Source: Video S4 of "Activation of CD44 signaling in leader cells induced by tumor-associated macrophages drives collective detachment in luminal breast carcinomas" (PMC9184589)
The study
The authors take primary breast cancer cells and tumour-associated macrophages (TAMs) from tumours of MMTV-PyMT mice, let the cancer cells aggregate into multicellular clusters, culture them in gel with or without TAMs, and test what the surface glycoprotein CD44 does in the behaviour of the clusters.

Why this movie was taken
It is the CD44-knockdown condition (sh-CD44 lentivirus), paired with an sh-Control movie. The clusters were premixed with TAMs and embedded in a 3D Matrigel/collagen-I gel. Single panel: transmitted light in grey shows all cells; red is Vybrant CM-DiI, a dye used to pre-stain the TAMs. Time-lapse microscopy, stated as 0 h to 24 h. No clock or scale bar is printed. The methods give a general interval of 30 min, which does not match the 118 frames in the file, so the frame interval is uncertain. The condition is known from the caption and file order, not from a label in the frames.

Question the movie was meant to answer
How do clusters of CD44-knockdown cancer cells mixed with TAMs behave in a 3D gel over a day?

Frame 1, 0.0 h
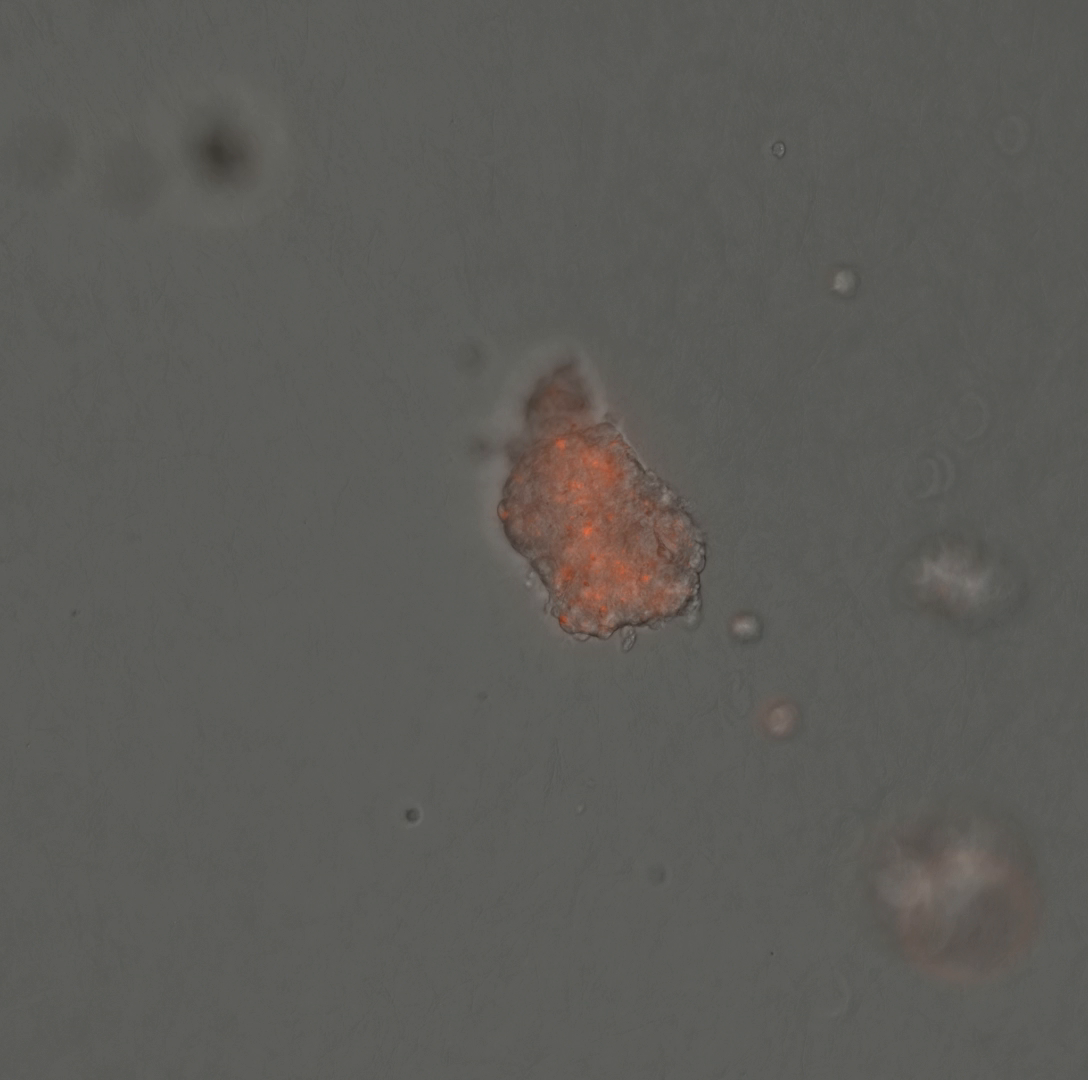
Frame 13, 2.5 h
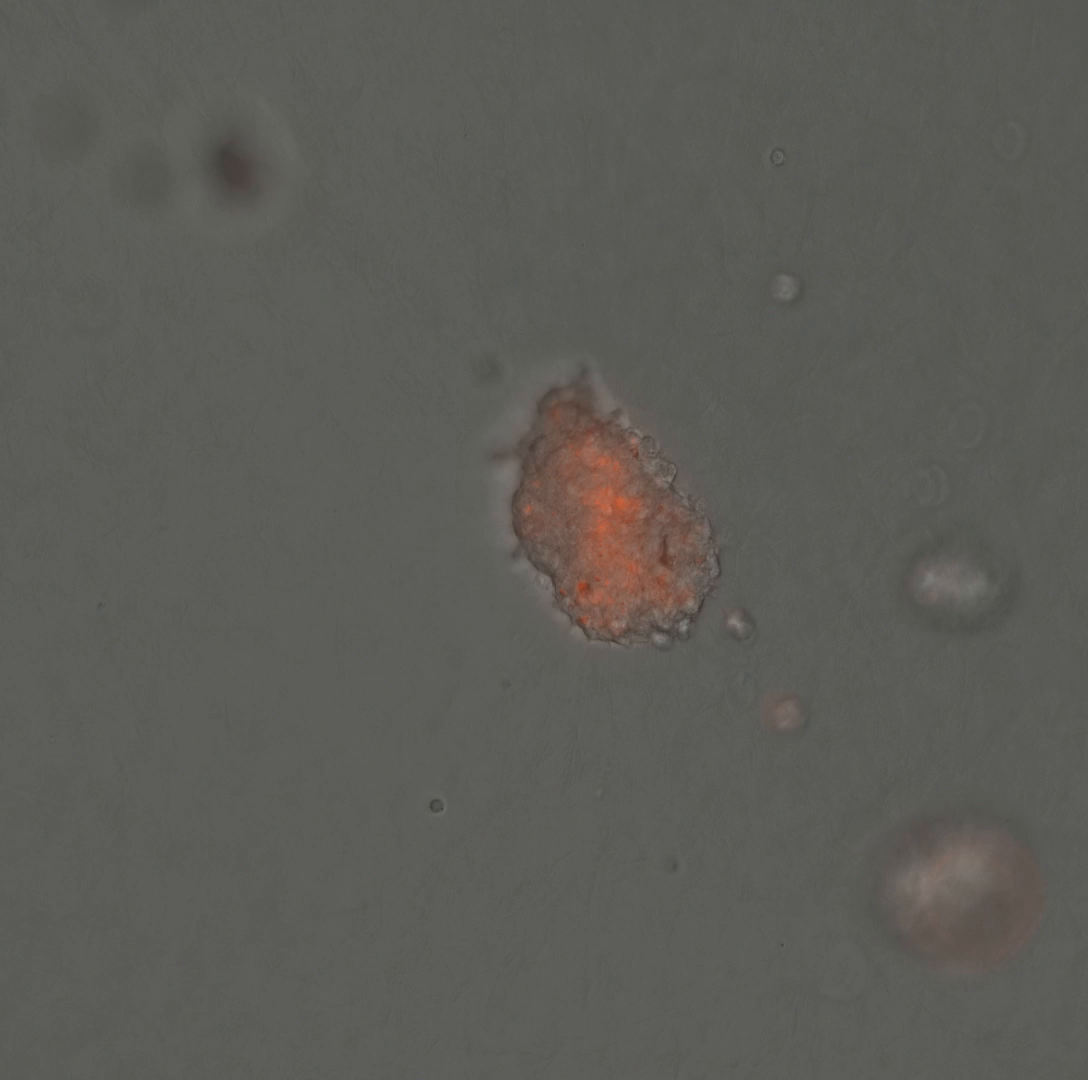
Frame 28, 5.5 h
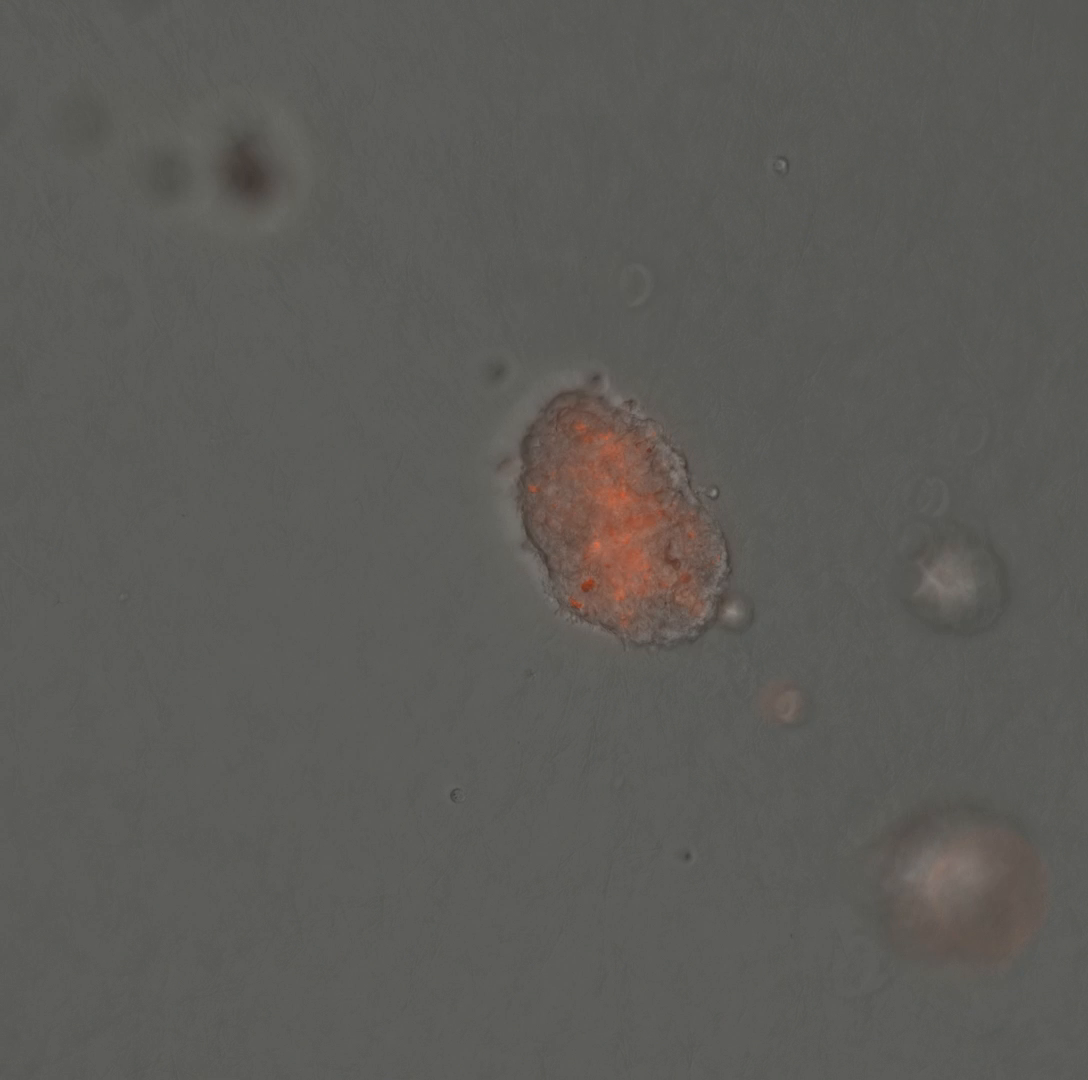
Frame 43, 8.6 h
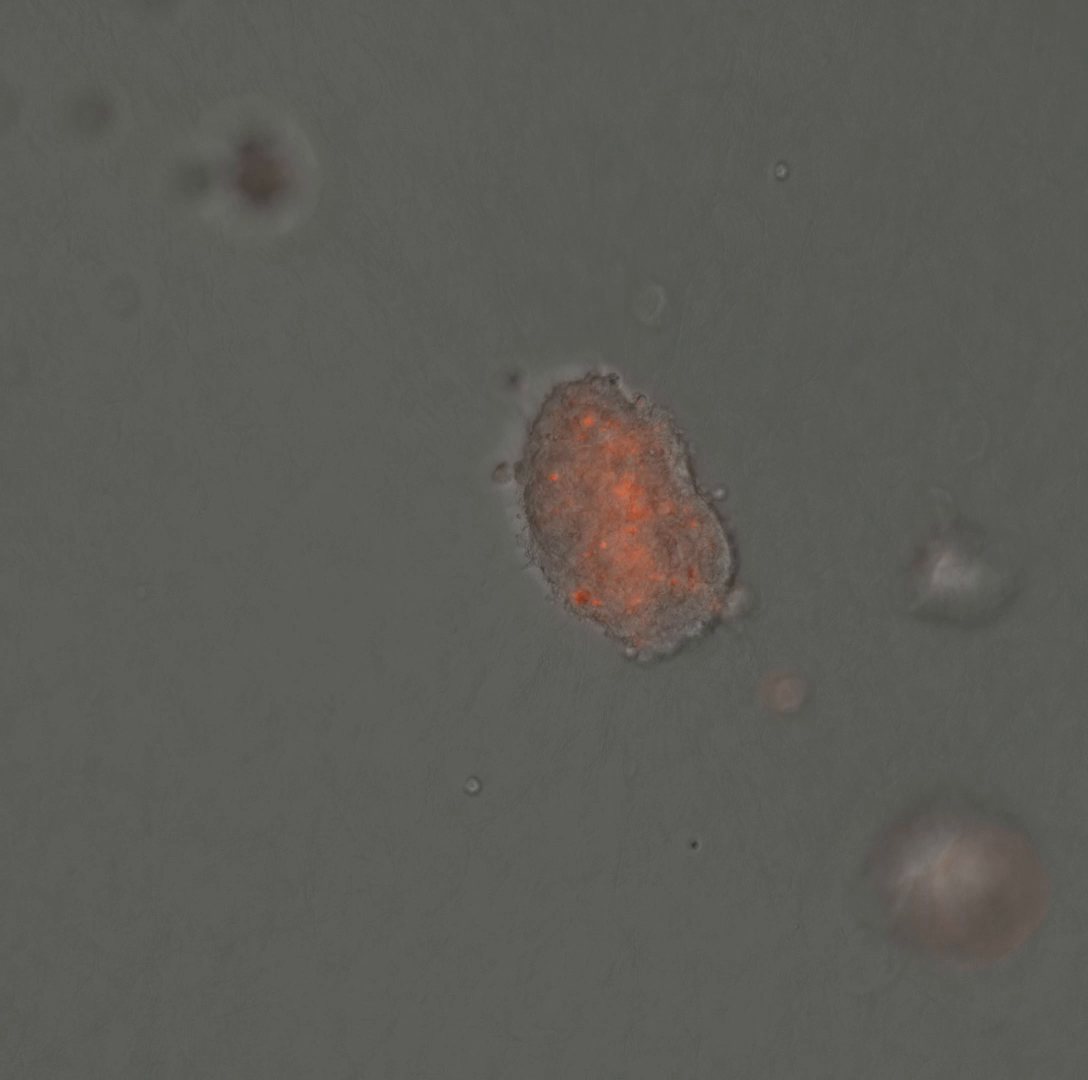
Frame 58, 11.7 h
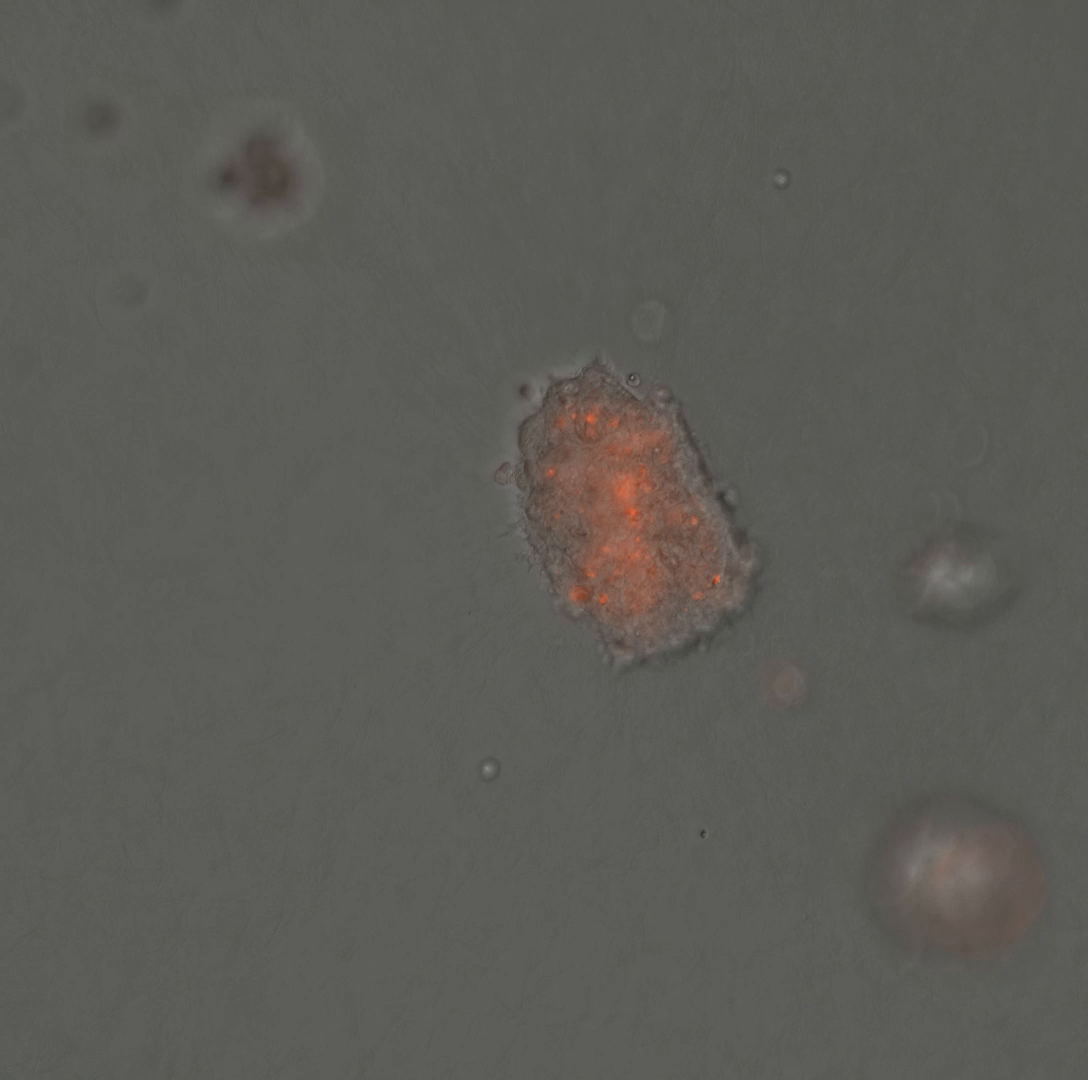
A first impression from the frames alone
The corner that becomes the most persistent front forms where the contracting gel delivered a satellite body. Seen: a small separate body lies off this corner from 0 h. It moves steadily closer together with other gel objects, reaches the margin at about 12 h as a small rounded, faintly CM-DiI-positive bump, and stops advancing. A discrete labelled spot is then seen just beneath it (about 14 h), and by 18.5-19.1 h spikes and two lasting processes occupy the site. The opposite lower corner also turned angular after a single cell carried to it lost its outline (about 9-10.3 h). Inference: traction may bring in nearby cells, and the docked cells may become or induce protrusive sites, so the place of outgrowth would be set partly by which cells contraction captures. The notes treat the body only as something replaced by spikes. Two sites in one cluster could be coincidence, and the body could be debris or lie at another depth.

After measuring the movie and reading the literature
Docked cell beside outgrowths probably coincidence, not cause
A small dyed body is carried with the shrinking gel onto one corner of a tumour-cell cluster and two spikes later grow on either side of it, but only one of the three docked bodies that could be scored has a lasting spike beside it, which chance alone could give.

The first reader proposed that the contracting gel delivers satellite cells and that the docking place becomes the lasting invasive corner. Delivery is real for the body examined. The consequence is not supported, and the tests that could settle it (z-stacks, photoconverted satellites, many clusters) cannot be run on these files.

A blurred body lies off the upper-left corner at 0 h and moves about 59 px toward the cluster by 13 h, when it overlaps the margin. Gel patches beside it move (48 to 72, 0 to 30) px over the same time, against (45,32) for the body; the same method recovers the motion of two beads. The body is therefore carried at about gel speed. In focus it is faintly dye-positive.

Three details change the story. The bright spot beneath the body is another object: traced back, it lies inside the cluster while the body is outside. The body is not replaced by spikes: it is round to at least 18 h, with a process rising on each flank. The sudden onset near 19 h coincides with refocusing in a file with about 40 distinct time points; thin spikes stood there at 15-16 h.

If docking set the site, other docked bodies should do the same. One of three scorable bodies does. A second, on the left margin, has short-lived spikes beside it but no lasting process. In the control-knockdown movie a strongly dyed satellite docks at about 19 h and leaves a low bump, while large processes grow elsewhere, the main one earlier. Under five hours remained, about what the first body needed, so this negative is weak. A third body, at the lower-right edge, loses its outline as the whole lower margin turns spiky and cannot be scored. Random placement would put 42-45 % of the margin within 40 px of a process; the 7 px distance of the first body is less ordinary, about 0.13-0.20 with four bodies, one of which I later withdrew as uncertain.

My reading, at 0.65, is coincidence among many outgrowths. A labelled cell reaching the margin from inside, or tensed matrix, may contribute; neither was tested. Local priming is not excluded (0.09).

The source paper uses these movies for CD44 and invasion only; I found no satellites in what I read. The nearest paper opened already has inward matrix movement and peripheral aggregates joining a spheroid before invasion.

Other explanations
1. Docked bodies induce outgrowth next to them (0.15). For: processes on both flanks of A; transient spikes near B and a spiky margin near C; spikes beside the top bubble. Against: no lasting process at B (1 of 3 overall); S3 satellite gets only a low bump, though follow-up was under 5 h and A's lasting pair also took about 5 h from docking.
2. Docked bodies become the processes (0.03). Against: A is a separate round body while the flanking processes appear. C cannot be excluded.
3. A dye-labelled cell from inside the cluster reaches the margin and marks or helps the outgrowth (0.25, can coexist). For: spot track; in S3 a reddish marginal cell at the base of one process and a spot in another. Against: red spots are abundant, dye can transfer; no chance test done.
4. Tensed matrix toward the far aggregate sets the direction (0.25, can coexist). For: spikes point broadly that way, faint strands between. Against: other lasting processes point elsewhere; fibres not imaged.
5. A only overlaps the corner in projection (0.2, can coexist). For: starts out of focus, single plane, and its focus differs from the margin at f88. Against: sharp with the corner at f66-84 and moves with it.

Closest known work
PMC13768457 (opened, passages), the nearest: MDA-MB-231 spheroids draw matrix landmarks inward, and peripheral aggregates compact onto the spheroid before invasion, one being incorporated in the invasive front. Same: inward gel movement and peripheral cells joining before outgrowth. Differs: aggregates, no macrophages, no test of docking against outgrowth site. Left as new: only a single dyed body docking between two later processes, without an established link.
PMC4896628 (opened, passages): spheroids pull collagen inward, checked with beads; tension is needed for invasion. No docking.
PMC6478854 (opened, passages): contracting fibroblasts drag macrophages passively and attract them actively. Here only gel-speed carriage was found.
PMC10760762 (abstract only): leader cells protrude along aligned collagen; bears on rival 4.

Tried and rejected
Body tracking is used only to f64 for A; B and C drift onto the margin after contact, so crops were used. The 'topdot' seed lost its bead; 'far' and 'far_small' were seeded on or between blurred objects. A radial flow fit (10 px rms, poor leave-one-out) was replaced by gel-patch tracking, which was checked against beads. The top bubble was first counted as a negative docked body and withdrawn after a closer look, which also lowers the weight of the chance test. Sites and margins were placed by hand, so that test is descriptive. In S3 a dark particle drifts inward to about (788,615) and at f70-76 a process extends to meet it; it does not dock first, so it is not a repeat, but it is a spatial association that my reading does not explain.

